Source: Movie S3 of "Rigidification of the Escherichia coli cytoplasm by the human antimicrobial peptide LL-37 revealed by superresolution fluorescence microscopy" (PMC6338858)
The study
The authors use live-cell superresolution imaging and single-particle tracking to ask how the human cationic antimicrobial peptide LL-37 affects components of the Escherichia coli cytoplasm, including DNA loci, ribosomes and proteins.

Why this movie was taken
It is a single-molecule recording of HU, a protein that binds nonspecifically to chromosomal DNA, in treated cells. Strain JCW44 carries a plasmid expressing HU fused to the photoconvertible fluorescent protein mEos2. The recording begins 30 min after the start of treatment with 4 µM LL-37 (no untreated cells are shown here). Left panel: phase contrast, showing cell outlines. Right panel: HU-mEos2 fluorescence in grey, where bright spots are labelled HU. Images are 30 ms apart, 100 frames, about 3 s; the clock is printed in seconds from the start of the recording. No scale bar is visible.

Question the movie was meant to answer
How do individual HU molecules move, if at all, in LL-37-treated cells?

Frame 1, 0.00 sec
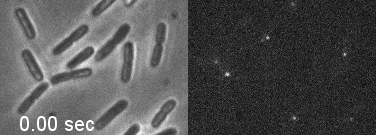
These are *E. coli* cells 30 minutes into treatment with LL-37, and the recording follows single copies of HU, a small, abundant protein that helps organise the chromosome. HU normally binds DNA without sequence preference and exchanges on and off it, so a molecule's motion combines the jiggling of the chromosome while bound with faster excursions when released. LL-37 is a positively charged, amphipathic peptide known to permeabilise both bacterial membranes. Once inside, it could bind polyanions such as DNA and ribosomes, and HU motion tests whether that changes how freely the nucleoid and its proteins move.

The cells remain phase-dark rods with continuous outlines, so they have not burst, although this does not show that their membranes are sealed. Several are constricted at midcell; whether division is still progressing cannot be judged here. Only a handful of HU-mEos2 molecules are visible, as expected if few copies are photoconverted at a time. The spots fall within cell outlines, and one cell holds a bright spot toward one pole and a fainter one nearer its middle. The bright spots are compact, which suggests little movement during the exposure, since a freely diffusing protein would tend to smear. One frame cannot separate immobilised HU from HU on slowly moving DNA; the following frames can test this.

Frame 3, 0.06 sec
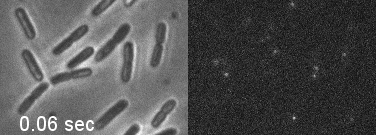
Several HU molecules hold their positions over these 60 ms. The spot near one pole of its cell stays put as it dims, as do the spot in one half of a constricted cell and the one in an isolated cell lower in the field. Freely diffusing protein in *E. coli* typically explores much of the cell in this time, so these copies are probably held on DNA or in some other slow-moving assembly. That is compatible with LL-37 restraining the nucleoid, but ordinary DNA binding could look the same over three frames, and there is no untreated cell to compare.

The larger changes are in which molecules emit. One bright HU spot fades while another appears near the pole of a neighbouring short cell, a separate molecule since HU would not cross between cells. In a further cell, a diffuse signal gives way to two spots. Photoconversion, blinking and bleaching of mEos2 could explain these changes, though the diffuse signal might also be a mobile or out-of-focus copy.

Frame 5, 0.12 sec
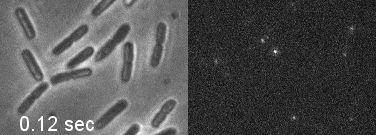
HU copies keep coming on and off without visibly changing place, which strengthens the case that many are held. The copy near the pole of the short cell brightens over successive frames without moving, and the one in the isolated lower cell also stays put. In the constricted cell, a new spot appears in the other half and dims in place, while the earlier one nearly vanishes and then returns at the same site. A faint spot near the middle of another cell likewise disappears and reappears brighter. These look like the same molecules blinking where they are held, although a second copy at the site is possible.

Other spots, including the pair in one cell, vanish within a frame, probably by blinking or bleaching, though release into fast diffusion would look similar. Fast HU would blur and be undercounted. In untreated *E. coli*, tracking studies find HU exchanging rapidly among DNA sites, so longer confinement would point more strongly to LL-37 restraint.

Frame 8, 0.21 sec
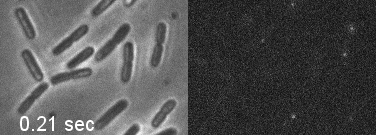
HU is still confined, and longer tracks now show it. Steady copies in the edge cell, in the lower constricted cell and near midcell in the cell beside its neighbours' poles have been in place since the start, and both halves of the deeply constricted cell still hold HU at their earlier positions. The copy in the isolated lower cell creeps by only about a fifth of a cell width in 0.2 s, as an anchor that itself drifts might allow. In untreated *E. coli*, about a quarter of HU was immobile for a whole short track of roughly 75 ms and the rest moved (PMC8022225), so holding this widely favours unusual restraint. LL-37 bridging DNA and proteins by charge is a plausible cause, but long-lived DNA binding remains possible without an untreated control.

The brightest copy, near the pole of the short cell, dims in place at 0.18 s and is dark by 0.21 s, more like blinking or bleaching than escape. In a neighbouring cell, HU signal alternates between two sites less than a cell width apart. Both emit together at 0.12 and 0.18 s, so two fixed, blinking molecules explain this better than one hopping.

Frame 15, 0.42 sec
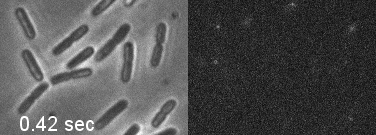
HU stays confined in most cells, and some sites now hold for 0.3 to 0.4 s. In the isolated lower cell, the long-followed copy lasts to 0.30 s, having crept about a fifth of a cell width in all; a second copy lights up toward the other end at 0.24 s and holds its place, and both are dark by 0.36 s. In the deeply constricted cell, the copy in one half fades in place while the other half's site persists, dim and blurred by 0.42 s. The lower constricted cell's copy has kept its site since the start. In the upright cell at the far left a new copy holds from 0.36 s, while its neighbour re-emits at a fixed midcell site. Confinement across many cells fits widespread LL-37 crosslinking of the nucleoid, though this is inferred without a control.

In a cell at the field's edge, HU seems to broaden at 0.39 s, but the compact copy keeps its old position while a hazier signal lights beside it for one frame, about half a cell width away. A second, poorly focused or briefly slowed copy explains this better than loosening of the first. Two broad, hazy patches lie outside any cell outline, so they say nothing about mobile intracellular HU.

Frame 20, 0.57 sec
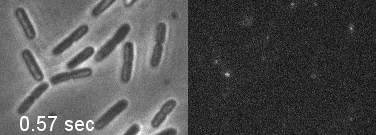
HU is still held in place, and one cell now shows this for two copies at once. Beside its neighbours' poles, one copy near the cell end emerges faintly at 0.45 s, brightens and keeps its site to 0.57 s, while a dimmer copy near midcell emits with only brief dimming at the place it has held since the start. Both emit together in several frames, so they are separate molecules rather than one hopping. The polar copy briefly elongates along the cell at 0.51 s, then is compact again; small local motion or photon noise could explain this.

The short cell shows HU toward the pole opposite its earlier bright copy, flashing at 0.48 s with faint signal there before and after. This is a different site, about a cell width or more from the first, so it is probably another copy, one that blinks or bleaches where it is held. The constricted cell's copy in one half also recovers brightness without moving. In the edge cell, the compact copy remains where it was and the signal beside it is gone. These anchored sites fit LL-37 rigidifying the nucleoid, though the movie cannot identify the tether.

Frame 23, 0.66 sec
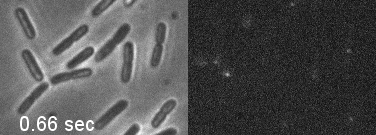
HU remains anchored: the copy near the pole of the cell beside its neighbours' poles has now kept its site for about 0.2 s since emerging at 0.45 s, and its midcell companion still emits dimly in place. In the edge cell and the lower constricted cell, HU dims and returns without clear displacement; both copies have been at these sites, almost without a break, since the recording began.

The main change is in the other, deeply constricted cell. HU emits in one half from 0.09 through 0.60 s; by 0.63 s that site is dark and a signal appears in the other half, close to the constriction, broad at first and compact by 0.66 s. A fast jump through the constriction is possible, but both halves held HU earlier, so one copy going dark as another recovers is the simpler reading. The initial breadth might reflect slight local motion or a weak signal. In the upright cell to its side, a weak copy near one pole has kept its place from 0.57 s, so it too is probably held. Overall, HU still looks tightly restrained, compatible with LL-37 crosslinking.

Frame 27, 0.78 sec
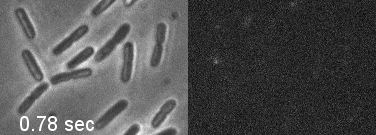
HU still shows no clear travel, and the pair in the cell beside its neighbours' poles makes the strongest case. The polar copy dims in place from 0.66 s and is dark by 0.75 s, so its site has lasted roughly 0.27 s since emerging. Its companion nearer midcell brightens at its old position as the polar one fades. Both emit together through 0.72 s, so this is two held molecules changing brightness, not one moving between sites. Blinking or bleaching of mEos2 fits the polar loss best.

The edge cell's HU copy likewise flares at 0.69 s and dims again by 0.78 s at one site. In the upright cell, the weak copy near one pole keeps its position to 0.69 s and is then lost, about 0.12 s of holding before it blinks or bleaches. The lower constricted cell's copy, at one site since the start, fades in place by 0.78 s. The deeply constricted cell goes dark. Confinement remains compatible with LL-37 crosslinking HU-bound DNA, while fast copies could still be missed.

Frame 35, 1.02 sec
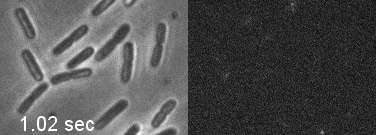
HU in the cell beside its neighbours' poles is still held at two places, but the polar signal may not be the earlier molecule. Faint emission near that pole returns by 0.81 s, is bright and compact from 0.90 to 0.99 s and dim at 1.02 s, steady throughout yet centred about a fifth of a cell width from the site that went dark at 0.75 s. A second anchored copy nearby, or a small shift during the dark gap, would explain this; simple blinking of one fixed copy would not. Its companion nearer midcell fades in place, weak at 0.90 s and dark by 0.93 s, ending about 0.9 s of nearly continuous emission from one site.

The edge cell's HU resolves into two adjacent spots at 0.84 to 0.87 s, then looks single again, as expected if another copy lights beside the long-held one. The lower constricted cell, at a slightly different place from before, and a neighbour cut off by the field's edge each show HU briefly, too short to judge motion. Such persistence fits DNA and protein crosslinked by LL-37, a mechanism still inferred.

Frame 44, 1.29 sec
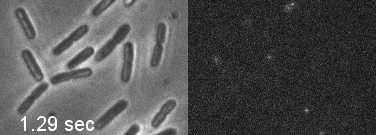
HU is still held, and the neighbour cut off by the field's edge, where HU was on too briefly to judge earlier, now adds evidence. Its copy stays at one site from 1.02 to 1.29 s, nearly dark around 1.14 s, bright at 1.20 s and faint by the end. A freely diffusing copy is unlikely to return to the same place after such a gap, so blinking while held fits best, though another copy at that site could do the same.

In the edge cell, the long-held compact copy stays steady throughout. Another HU signal flashes nearer the cell's pole at 1.05 s for a single frame, and a hazier one appears beside the held copy by 1.20 s and persists. Each emits together with the held copy, so these are additional molecules, the flash too brief to say whether it was mobile. In the cell beside its neighbours' poles, the polar site is dark while HU re-emits nearer midcell from about 1.17 s, by 1.29 s about a fifth of a cell width from its old position. HU in the short cell emits near its middle at 1.20 and 1.29 s, dark between; the isolated lower cell's copy holds over 1.26 to 1.29 s, too briefly to weigh much. LL-37 crosslinking remains plausible but inferred.

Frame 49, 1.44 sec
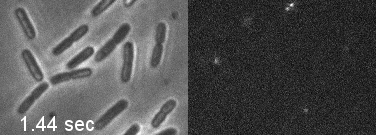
HU remains tightly held, and the isolated lower cell now carries more weight than I gave it: its copy has kept essentially one site from 1.26 to 1.44 s, about 0.18 s of nearly continuous emission, changing mainly in brightness. A freely diffusing protein would probably have left that spot. In the cell beside its neighbours' poles, HU nearer midcell weakens at 1.32 s, then emits brightly from 1.38 s onward, within about a fifth of a cell width of its old position. A blinking, anchored copy or two neighbouring ones could do this.

The edge cell gives the clearest two-copy view yet. Its long-held HU copy dims at 1.38 s, then two compact spots shine side by side at 1.44 s, confirming separate emitters. In the short cell, HU near the middle persists faintly to 1.35 s before going dark. The deeply constricted cell shows faint HU beside its constriction from 1.32 s, weak but at one place in successive frames, so it too looks held. This fits LL-37 crosslinking, but the tether and the untreated behaviour remain unseen.

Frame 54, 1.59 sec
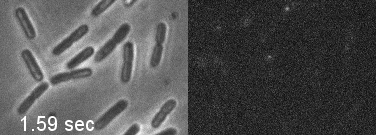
HU remains anchored, and several sites lengthen their record before going dark. In the isolated lower cell, HU stays compact at one position to 1.53 s and is dark by 1.56 s, about 0.27 s since 1.26 s, so abrupt loss without drift favours blinking or bleaching over gradual release. HU nearer midcell in the cell beside its neighbours' poles holds from 1.38 to 1.56 s, then nearly vanishes. The edge cell's two copies keep their spacing as their relative brightness changes, until one remains at 1.59 s. In the short cell, the middle site emits at 1.50 s, goes dark and returns brightly at 1.59 s, again suggesting a held emitter.

The deeply constricted cell is less clear: weak HU signal in one half appears farther from, then closer to, the constriction between 1.50 and 1.53 s. This could be a mobile copy or two blinking ones. Confinement is thus the dominant behaviour among detectable HU, compatible with LL-37 crosslinking, but perhaps not universal.

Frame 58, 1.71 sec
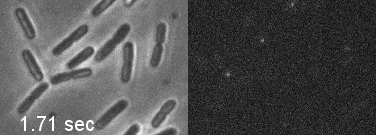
HU stays confined, and the edge cell shows how blinking can mimic movement. HU emits only at the site nearer the pole at 1.59 s and only at the long-held site by 1.71 s, which alone could pass for a hop. At 1.68 s both are lit side by side, so two copies taking turns explain it better. The one nearer the pole is not perfectly fixed: by 1.68 s it lies about a fifth of a cell width closer to the pole than at 1.59 s, through slight creep or emission from a third copy.

The short cell's middle copy fades in place at 1.62 s and is dark by 1.65 s. In the longer cell alongside it, HU lights up at 1.62 s and keeps its site to 1.71 s, the same site that emitted in the first 0.2 s. In the upright cell at the top left of the group, a faint copy on since 1.50 s holds to 1.68 s, then goes dark. HU also flashes on near the pole of the cell beside its neighbours' poles at 1.71 s, apparently at its earlier site. The deeply constricted cell's weak signal keeps its place beside the constriction. LL-37 crosslinking remains a plausible, untested explanation.

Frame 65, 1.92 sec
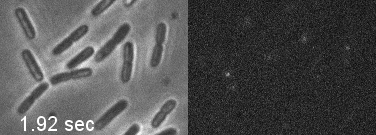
HU's clearest case of confinement is again the copy at the pole of the cell beside its neighbours' poles. It stays compact from 1.71 to 1.92 s, brightest near 1.89 s, about 0.2 s without visible travel. The short cell's middle site emits again, faint but fixed, from 1.74 s on. HU close to the constriction of the deeply constricted cell also sharpens in place by 1.86 to 1.92 s, strengthening its count as a held copy.

The large neighbouring rod gives the best candidate so far for moving HU. A faint signal near one end at 1.83 s is joined at 1.86 s by a broad smear about a cell width further along; nothing clear shows at 1.89 s, and at 1.92 s a brighter spot lies further along still. If this is one copy, it covered about two cell widths in 0.09 s, much faster than the mobile HU of untreated cells (PMC8022225), so it would have to be largely off DNA. Faint signal still at the first place at 1.86 s means two or three brief emitters are also possible. In the cell whose pole abuts the first one, HU is broad at 1.74 s, compact and bright at 1.77 s, and gone by 1.80 s, perhaps a mobile copy slowed by binding or a poorly focused emitter. LL-37 restraint fits most detectable HU, though perhaps not all.

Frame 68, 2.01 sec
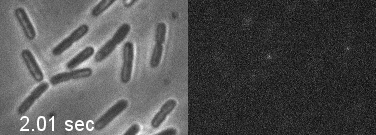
HU remains mostly held in place. The polar copy in the cell beside its neighbours' poles dims at its own site through 1.98 s and is dark by 2.01 s. That site has emitted since 1.71 s, so about 0.27 s without clear travel, and the in-place loss fits blinking or bleaching better than release. In the deeply constricted cell, HU near the constriction flickers but keeps its position to 2.01 s, supporting its count as a held copy. The short cell's middle copy re-emits at its known site, broad at 1.98 s and compact at 2.01 s.

The large rod is the exception. Its HU signal is fainter, elongated and a further half cell width along at 1.95 s, then lost. From 1.83 s the signal has advanced in one direction through four positions, over about half the rod's length in 0.12 s. A mobile copy, mostly off DNA, would explain that order, though several brief emitters could produce it by chance. The cell abutting the first shows weak HU near its pole only to 1.95 s. LL-37 crosslinking still fits the held majority, without excluding a looser fraction.

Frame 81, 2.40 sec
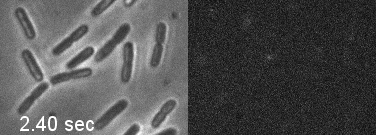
HU in the short cell supplies strong evidence of anchoring. Its middle site is lit at 2.01 s, dark at 2.07 s, then emits at the same place in every frame from 2.10 to 2.40 s, faintest around 2.34 to 2.37 s. With the earlier emissions from 1.20 s, HU has recurred near this site for over a second, more easily explained by a held, blinking copy than by repeated chance returns, though several copies could share the site. The upright cell at the top left of the group adds a new case: a copy close to one pole lights at 2.10 s and flickers at one place to 2.40 s.

In the cell beside its neighbours' poles, HU flashes near the pole at 2.07 s, then a compact copy nearer midcell emits from 2.19 to 2.34 s and is dark by 2.37 s. It is at the midcell site held early in the recording, so re-emission there fits better than a move from the pole. In the deeply constricted cell, HU by the constriction fades in place by 2.13 s. Tight restraint fits LL-37 crosslinking, still without an untreated comparison.

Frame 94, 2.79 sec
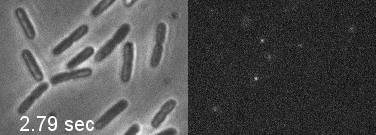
HU in the short cell still makes a strong case for anchoring: its middle site, first lit at 1.20 s, is visible again from 2.40 to 2.79 s, bright at 2.46 and 2.67 s and dim in between, without clear displacement. The copy close to the pole of the upright cell at the top left of the group likewise keeps flickering at one place. In the edge cell, the long-held site stays dark. A compact copy nearer the pole emits at one place at 2.46, 2.52 and 2.73 s, and between 2.55 and 2.64 s a broad signal lies about a third of a cell width from it. This could be a poorly focused second copy or local motion of a looser one.

The cell beside its neighbours' poles is less settled. HU near that pole is compact at 2.52 s and broader at 2.58 s; at 2.67 s a compact spot lies nearer midcell while a faint one remains near the pole. Their co-emission favours two copies, but slight local motion of the polar one is possible.

By 2.79 s HU shines in two rods, one of them at a site that emitted before; a single bright frame cannot show motion. Detectable HU remains mostly restrained, compatible with LL-37 crosslinking the nucleoid.

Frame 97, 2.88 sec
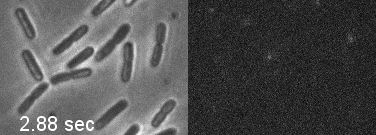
HU in the short cell is still held: its middle copy emits faintly at one site from 2.79 to 2.88 s, extending a record of recurrent emission there that began at 1.20 s. The two copies that shone brightest at 2.79 s, in the longer cell alongside the short cell and in the rod below it, are dark by 2.82 s. The first lit the site that emitted in the opening 0.2 s and from 1.62 to 1.71 s, so re-emission from a held copy, or from another at the same anchor, is likely; the second was on too briefly to separate blinking from release.

The deeply constricted cell is more ambiguous. HU stays toward the outer end of one half to 2.82 s, nearly disappears at 2.85 s, then appears about a cell width closer to the constriction, in the same half, at 2.88 s. One copy could have moved. The site held beside the constriction around 2 s lies in the other half, so it cannot explain this, but weak HU was seen at about this new place at 1.53 s, and a second copy re-emitting there is as likely.

Detectable HU remains mostly restrained, compatible with LL-37 crosslinking the nucleoid but not proof of it.

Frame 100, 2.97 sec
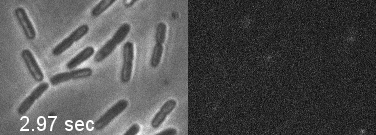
HU stays held to the end of the recording. The short cell's middle copy is bright at 2.88 s, almost lost at 2.91 s, bright again at 2.94 s and faint at 2.97 s, all at one site. HU has therefore recurred there, on and off, for nearly 1.8 s, best explained by blinking of one or a few anchored copies.

In the deeply constricted cell, the HU that appeared closer to the constriction at 2.88 s keeps its place through 2.97 s, fading only at the end. Faint signal returns at the outer site by 2.94 s while this one is still lit, so two copies now fit better than the movement I left open, though a copy that moved and was then captured is not excluded. New HU in a cell cut off by the field's edge appears only at 2.97 s, too late to judge.

Over these 3 s, most detectable HU showed no clear travel, while fast copies could be undercounted. LL-37 crosslinking the nucleoid would explain this, but the movie shows neither the tether nor untreated cells.

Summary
HU binds chromosomal DNA without sequence preference and, in untreated *E. coli*, mostly exchanges rapidly among sites, so its motion reports both chromosome jiggling and unbinding. From the start of the recording, 30 min into LL-37 treatment, cells stayed phase-dark and rod-shaped; their outlines say nothing about slow changes over only 3 s. Most HU copies that could be followed stayed where they first appeared, changing mainly in brightness. The longest records were the edge cell's copy (0.00 to 1.56 s, almost unbroken), the midcell copy beside its neighbours' poles (0.00 to 0.90 s), the lower constricted cell (0.00 to 0.75 s) and the outer site of the deeply constricted cell (0.09 to 0.60 s). The short cell's middle site recurred from 1.20 to 2.97 s. Blinking of held mEos2 fusions best explains the gaps, although several copies could share a site. The large rod, around 1.83 to 1.95 s, gave the best candidate for moving HU. LL-37 bridging of DNA and proteins by charge would probably produce such restraint. Another possibility is a nucleoid made less dynamic because growth has stopped: LL-37 at this dose slows or halts growth within 10 min (PMC5509375), and a very slow HU state appears in untreated stationary-phase cells (PMC13126253).

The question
HU molecules that stay visible for at least four frames barely move. Their typical frame-to-frame step is about 4% of a cell width, does not grow from 30 to 240 ms, and is close to the localisation error. If cells are about 1 µm wide, mobile HU in untreated cells (about 0.33 µm²/s, PMC8022225) would take steps roughly five times larger. A few copies creep by about a fifth of a cell width. The best frames are 0.00 to 0.72 s (several long-held sites), 0.45 to 0.72 s (two sites lit together in one cell), 1.26 to 1.53 s (isolated lower cell) and 1.20 to 2.97 s (short cell). The movie answers the question partly. Near-immobility is clear for the persistent copies, but most appearances last only one to three frames and cannot be judged, fast copies would blur and be missed, and linking emissions across dark gaps is inference. About a quarter of HU is long-lived on DNA even without treatment (PMC8022225), so without untreated cells the movie cannot show that LL-37 caused the restraint.

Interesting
1. HU is held within about half a cell width of a cell end (0.00, 0.57 and 1.71 to 1.98 s; upright cell from 2.10 s). The nucleoid may reach that far, or HU may be tethered to something other than DNA. Confidence is low without a DNA signal; co-imaging a DNA stain, and tracking a DNA-binding mutant of HU, would separate these.

2. HU signal advances in one direction over about half the large rod in 0.12 s (1.83 to 1.95 s), and other brief shifts occur (deeply constricted cell, 1.50 to 1.53 s). A looser, largely DNA-free HU fraction may survive treatment, but several blinking copies could fit. Confidence is low to moderate; shorter stroboscopic exposures and step-size distributions, with untreated and fixed cells as limits, would test it.

3. Two hazy patches lie outside any cell outline. One is present throughout and the other, beside a cell, comes and goes; both are broader than HU spots in cells. They could be HU or DNA released from a damaged cell and lying out of focus, or fluorescent debris. I am fairly sure they are real, unsure what they are; DNase treatment and a strain lacking mEos2 would help decide.

